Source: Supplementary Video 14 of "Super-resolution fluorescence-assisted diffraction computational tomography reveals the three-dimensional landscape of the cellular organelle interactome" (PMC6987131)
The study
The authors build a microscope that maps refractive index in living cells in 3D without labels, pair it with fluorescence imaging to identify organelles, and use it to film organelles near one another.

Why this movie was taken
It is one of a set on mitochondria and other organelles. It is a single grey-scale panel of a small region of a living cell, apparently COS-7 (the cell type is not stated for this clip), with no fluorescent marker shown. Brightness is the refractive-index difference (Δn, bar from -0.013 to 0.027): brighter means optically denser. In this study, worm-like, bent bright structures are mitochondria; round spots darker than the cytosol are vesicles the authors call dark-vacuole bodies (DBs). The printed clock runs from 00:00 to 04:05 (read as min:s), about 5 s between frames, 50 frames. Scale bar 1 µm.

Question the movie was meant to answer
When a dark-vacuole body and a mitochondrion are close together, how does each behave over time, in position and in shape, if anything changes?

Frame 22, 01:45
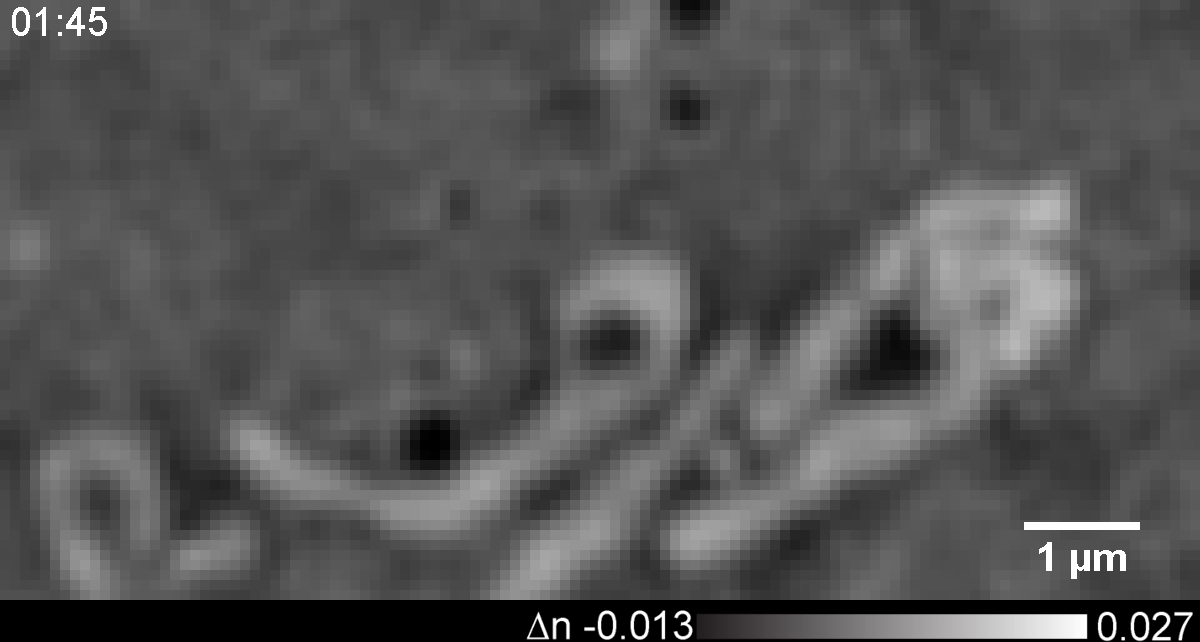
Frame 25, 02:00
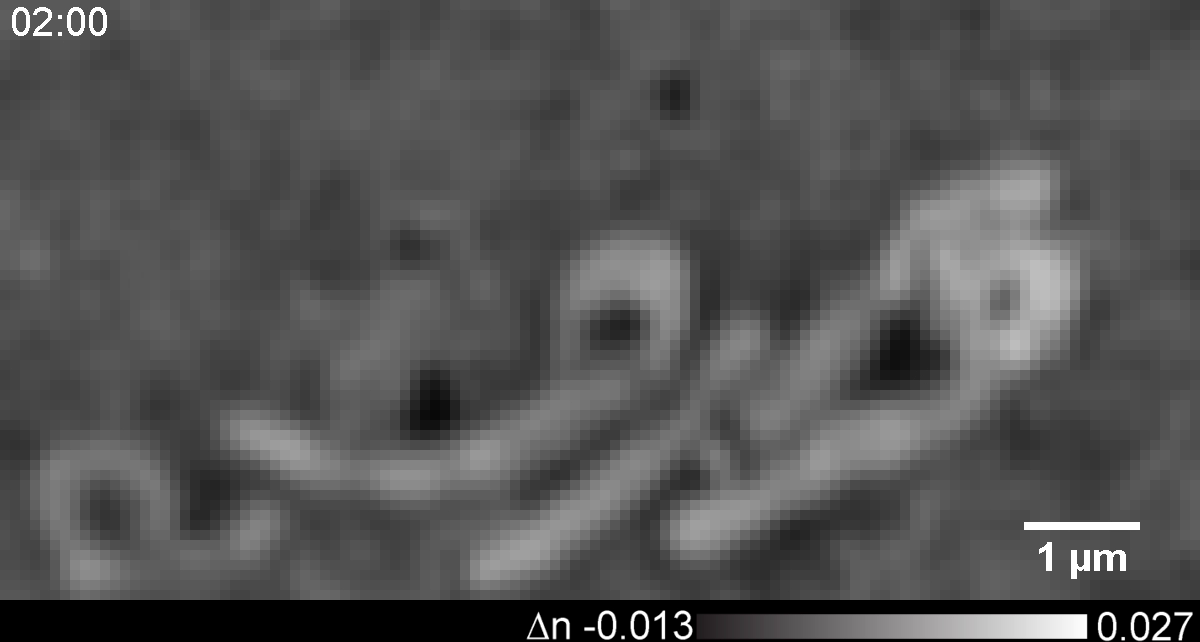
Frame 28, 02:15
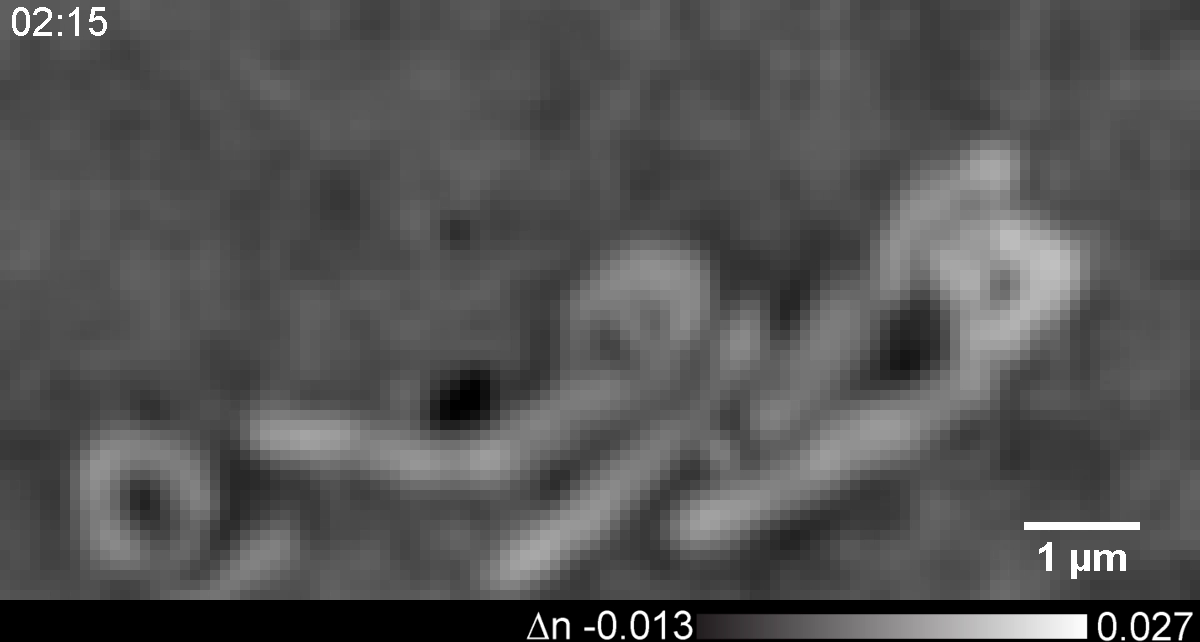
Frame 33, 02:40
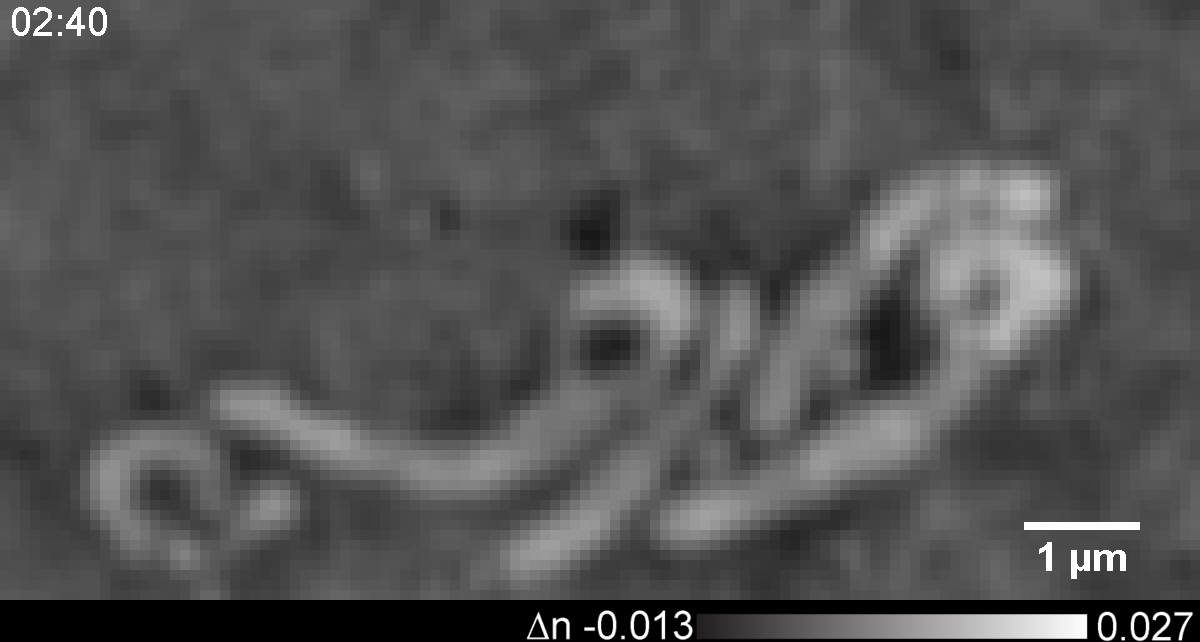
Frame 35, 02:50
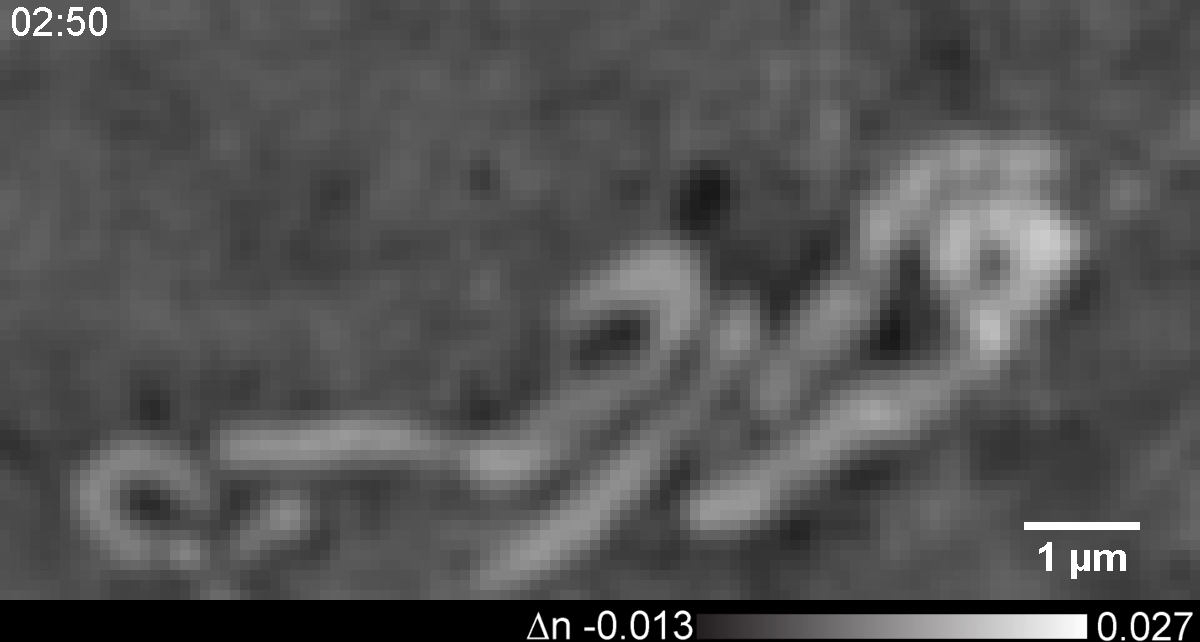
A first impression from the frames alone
A dense bead forms beside the parked DB, outlasts it, and borders a later constriction and gap. Seen: from about 01:45-01:55 one stretch of the arm next to the stationary DB becomes denser than its surroundings. The dense spot stays within roughly 0.2 µm of the same place at 02:05-02:30. After the DB leaves at 02:30 it remains, and by 02:45-03:05 it is a distinct bead. The tubule beside it is thin or absent at 03:05, with a clear gap noted at 03:10 and bridging at 03:15. Known: in other mammalian cells, lysosome contacts can mark mitochondrial fission sites. Inference: if DBs are endolysosomal, prolonged contact could leave a marked spot (local matrix condensation, constriction or an ER/Drp1 site) that acts after the DB has gone. Alternatives: an edge overshoot beside a dark object, which does not explain persistence after departure; overlap or tilt at a kink; or mitochondrial material sliding past a fixed anchor.

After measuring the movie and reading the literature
Mitochondrial bright spot outlasts vesicle; fission not shown
In one movie, a bright spot on a mitochondrion stays put after a neighbouring vesicle leaves and a one-frame gap opens beside it, but the spot was there before the vesicle settled, similar spots are common away from vesicles, and the gap bridges again, so the movie does not show that the vesicle marked a division site.

This is one event on one mitochondrion. The tests that would decide it, depth data and ER, Drp1 and vesicle labels, are not available. Those that could be run went mostly against the claim.

A dark-vacuole body (DB) drags out one arm of a folded mitochondrion, lies beside it for about 45 s, and leaves. The first reader proposed that a dense bead formed at the contact, outlived it, and marked a later division site.

Seen: a maximum of about 10-12e-3 in Δn stays within about 0.1 µm sd over frames 21-40 and is detected in 9 of 9 frames after the DB has gone, at 9.7-11.8e-3. A stretch beside it fades from frame 35 and at frame 39 is hard to tell from background. Overshoot next to a dark object cannot be the whole account.

Not confirmed: formation during contact. The spot is already 12.0-12.5e-3 in frames 20-21, before the DB settles, and its smoothed peak does not rise. It stands out later mainly because its neighbours dim. Against this, it is broader in frames 36 and 38, but not 37. The DB slides about 0.4 µm while the spot stays, with centres 0.54-0.61 µm apart.

The spot is not special. Of 758 such maxima in the movie, 597 are more than 0.8 µm from a detected dark spot, over half of them at 10e-3 or more. The base had a thick dense end from early in the encounter; that the later spot is the same end is inferred, not tracked.

The gap is a clear break in one frame, with a faint strand before and after. The arm then shortens toward the base, which suggests it was still joined. A neighbouring mitochondrion stays bright, so any tilt is local. Thinning, tilt and brief separation cannot be told apart. One point favours the first reader: the gap lies near the DB's earlier position.

The whole sequence repeats in 0 of 2 testable movies. In Video 15 a spot appears beside a DB and fades, with no gap; Video 16 was judged by eye only.

The paper uses this movie for shape change on collision; Fig. 4e stops at 02:00, before the late events. Nearest in print is PMC10998583: tubules pulled from a thicker mitochondrial body break or retract. PMC5679753 shows recoverable thinning under force.

My view: a thick-thin junction on a pulled tubule with a passing thin or out-of-plane stretch, about 60%; cause untested. A vesicle-left division mark, about 5%.

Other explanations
1. DB contact leaves a lasting division mark (first reader). FOR: spot outlasts the DB in 9 of 9 frames; gap close to the old resting position. AGAINST: spot predates parking, many similar spots elsewhere, a break in only 1 frame, 0 of 2 repeats; DB identity and ER/Drp1 untested. 5%.
2. A true, reversible constriction, from DB pulling or otherwise. FOR: the DB dragged and straightened this arm (frames 8-22); recoverable force thinning is known. AGAINST: deepest thinning is about 40 s after departure. About 40%; this overlaps the favoured account, which does not choose between thinning and local tilt.
3. Complete fission then refusion or overlap of ends. FOR: f39 signal is only about 1.8e-3 over background, near the noise. AGAINST: one frame, residual strand on either side in time. 10%.
4. Reconstruction overshoot beside the dark DB. It could raise the spot in frames 21-30; the two flanking maxima fit. AGAINST: spot about as bright in f31-39. As sole cause under 5%.
5. Motion smear within the roughly 1.2 s acquisition. Possible for the single gap frame; cannot explain frames 36-38. 5-10%.

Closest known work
Nearest: PMC10998583 (passages opened): a thin tubule pulled from a thicker mitochondrial body, in COS-7 among others, either disconnects at the body-tubule junction or within the tubule, or retracts to the body. Same: thin arm, bulky base, thinning by the junction, then retraction. Differs: fluorescent membrane label, followed fates, no DB. What is left as new: only that one DB had touched this arm earlier, in a label-free image; its causal role is untested.
PMC6987131 (source; passages and Figs 4-5 opened): same movie; DB contact reshapes or splits mitochondria; no delayed bead or gap found in what I read.
PMC5679753 (passages opened): objects striking mitochondria thin them, with fission or, without DRP1, recovery; constrictions also occur sporadically in unperturbed tubules. Differs: thinning comes at the time of force.
PMC8429648 (passages opened): lysosomes at 43 of 73 divisions, ER at 73 of 73; only 3 of 100 three-way contacts gave fission; lysosomes mostly join after the ER. Differs: the lysosome is at the site at division, not gone.
PMC13627768, PMC11920102 (search abstracts only): pearling with continuous contour; transient tubulation before fragmentation.

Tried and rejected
Drift, duplicate frames and display clipping as causes. Whole-field focus change: neighbouring mitochondrion steady. Overshoot as sole cause: spot persists without the DB. Sharp kink as cause: turning angle 0-36 degrees with no steady relation to brightness. Cross-section integrals as a test of condensation: noisy and inflated when the DB darkens the background; the high values at f36 and f38 are reported but not decisive. Two early views failed because the movies were not yet open.

